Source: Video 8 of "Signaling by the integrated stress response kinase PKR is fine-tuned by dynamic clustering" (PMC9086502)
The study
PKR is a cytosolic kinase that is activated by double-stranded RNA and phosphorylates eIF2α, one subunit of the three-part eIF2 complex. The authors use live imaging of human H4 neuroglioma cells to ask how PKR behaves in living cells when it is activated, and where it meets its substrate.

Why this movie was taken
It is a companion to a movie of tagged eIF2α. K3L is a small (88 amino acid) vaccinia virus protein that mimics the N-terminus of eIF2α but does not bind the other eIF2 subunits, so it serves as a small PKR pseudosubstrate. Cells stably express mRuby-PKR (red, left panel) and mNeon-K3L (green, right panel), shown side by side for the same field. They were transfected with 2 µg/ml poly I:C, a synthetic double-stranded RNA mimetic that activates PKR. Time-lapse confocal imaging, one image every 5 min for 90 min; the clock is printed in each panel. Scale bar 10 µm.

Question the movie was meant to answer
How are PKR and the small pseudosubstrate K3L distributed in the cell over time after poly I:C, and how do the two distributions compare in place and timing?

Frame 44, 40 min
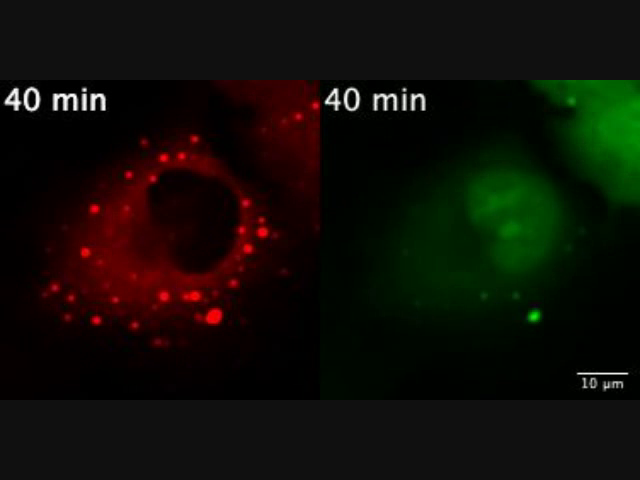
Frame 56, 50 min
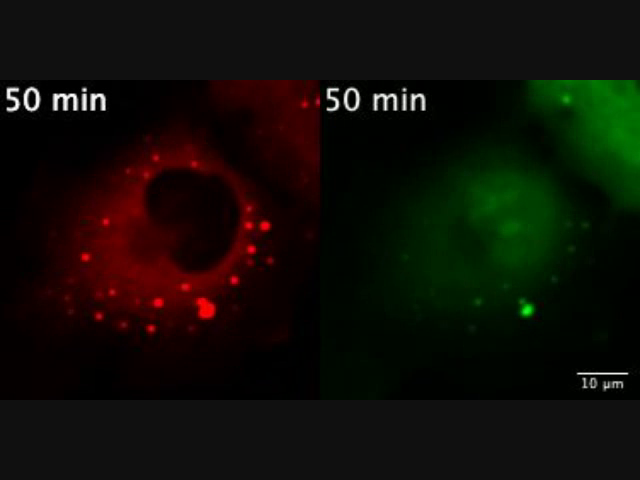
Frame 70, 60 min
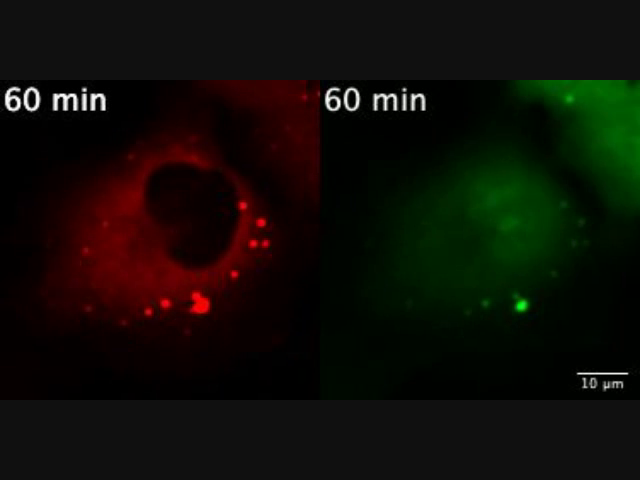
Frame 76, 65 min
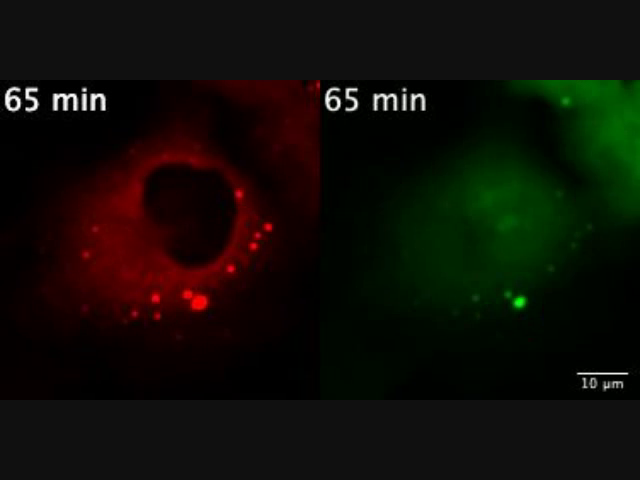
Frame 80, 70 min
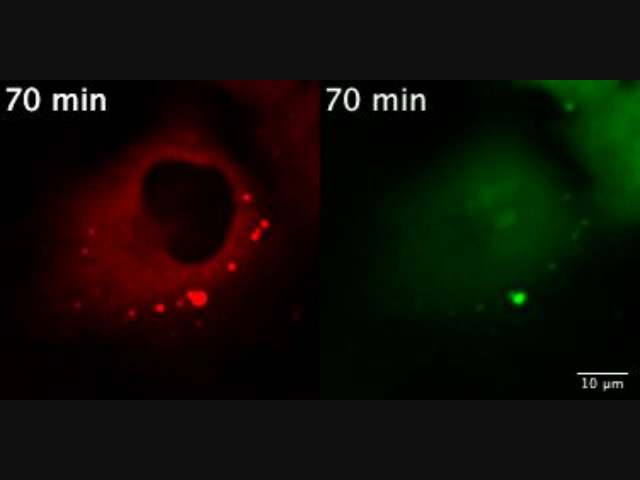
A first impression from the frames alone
K3L content is far from uniform between PKR clusters, and contact does not even it out. Seen: one cluster holds most of the visible clustered K3L, while foci that are bright in PKR carry only faint K3L. The companion stays much dimmer in K3L after repeated contact between 45 and 70 min, and at 90 min the two are separate, each with its own K3L. Inference: if all clusters were one well-mixed phase in equilibrium with the same cytosol, K3L concentration should be similar in each. The difference suggests distinct internal states, such as RNA length or density, PKR activation, or age. Display saturation of PKR and the filling of the focal volume by small foci could exaggerate it.

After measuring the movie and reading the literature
One big PKR cluster takes most K3L first
In the one cell that could be measured, the single largest PKR cluster filled with the viral decoy protein K3L about ten minutes before the small clusters and ended with roughly three to five times more K3L per unit of visible PKR, while the small clusters were much alike.

PKR gathers into clusters when a cell meets double-stranded RNA, and the small viral decoy K3L follows it in. The first reader saw that K3L is shared unequally and that contact does not even it out. The evidence is one large cluster in one cell, and exchange across the contact cannot be tested from this movie.

The inequality is real in this cell but simpler than stated. The big cluster is so bright in PKR that its centre is clipped, so I compared K3L with PKR on unclipped edge pixels. At 60 min it has about 0.3 units of K3L per unit PKR and distant bright foci 0.115; at 85 min, 0.61 against 0.13. At equal displayed PKR, K3L is still 2.5 and 4.6 times higher, and simulated clipping does not create such a gap. Among the distant foci 41 of 43 measurements lie between 0.05 and 0.20, so this is one cluster against many, not a broad scatter.

Timing adds a point. Big and small clusters both appear between the 20 and 25 min images, yet at 35 min the big one is 63% loaded and the small ones 11%; the latter pass half at 45 min. That argues against age and against slow diffusion, which would delay the largest. A large focal offset between colours could imitate part of the late gap, though a fixed offset should not change from 16-fold to 3-fold and then to 5-fold.

The contact argument is weak. Images are 5 min apart, and the satellite seen from 75 min lies on another side, where a dim focus was already present. Its K3L share is within or just above the small-focus range. Video 1 shows clusters touching as lobed groups and parting again, as the paper reports. Contact without complete merging is plausible; lack of K3L exchange is not shown.

The nearest explanation is the paper's own division into large clusters without P-body markers and small ones with them. In Video 3 the largest PKR clusters lack Dcp1a while most smaller ones carry it, but some small ones also lack it. That the K3L-rich cluster belongs to the large class is an inference; RNA load, kinase state and packing are untested. Video 7's largest cluster shows little eIF2a, although its values reach those of small foci here.

Fig. 4D already displays the unequal K3L, uncommented in the passages found, and variable composition of PKR foci is published. This is a modest, single-cell instance of known heterogeneity.

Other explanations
1. PKR clipping or a curved display exaggerates a shared ratio (0.05): clipped pixels left out, model gives 0.10-0.13, and level-matched pixels still differ 2.5-4.6x. 
2. Optical factor (sole cause 0.12; contributes 0.4): a focal offset between colours of 1 um gives an apparent 1.1-2.1x, and 1.5 um gives 1.2-4.8x, so an extreme offset could mimic the late gap. A fixed factor does not give 16x, then 3x, then 5x, unless focus drifts. Underfilling of the focal volume cancels in a ratio. 
3. Age (0.05): both kinds appear between the 20 and 25 min images. 
4. Bleed-through (<0.02): at 25 min PKR is clipped while K3L is near background. 
5. Entry limited by diffusion: would fill the largest last; the opposite is seen. 
6. Big cluster gains K3L by absorbing small ones: possible for the rise after 65 min; no step seen in integrated K3L at 70-75 min, but green is near clipping.
7. Touching bodies stay immiscible: not shown. Gel-like bodies, overlap within the focal depth, tethering, or contact shorter than exchange fit equally.

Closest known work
PMC9086502 (source; passages and figures opened): same cell in Fig. 4D, and two size classes by P-body markers; does not compare K3L between clusters. PMC9388085 (passages opened): dsRNA/PKR foci recruit different dsRNA-binding proteins to varying extents and the authors infer that composition varies between foci; no K3L, no entry time per cluster, no general P-body overlap. Left as new: K3L per PKR and its entry time differ between one large cluster and the small ones, in one cell. PMC8316449 seen only as a search listing.

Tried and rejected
Censored Gaussian fits to clipped PKR: unstable (width 13-15 px against 9-11 in green), not used. First size correlation (rho 0.46-0.77 from 50 min) included foci near the big cluster and faint foci; it fell to 0.26 once restricted to brighter far foci. Neighbour cell as replicate: too few foci. Integrated K3L as fusion test: limited by green near clipping. Counting foci for onset: 15-18 false detections in diffuse texture before 25 min, so PKR brightness at the big site and the displayed frames were used instead. First Video 3 measurement ran out of memory and was redone. An earlier draft said 42 of 43; the histogram gives 41 of 43.

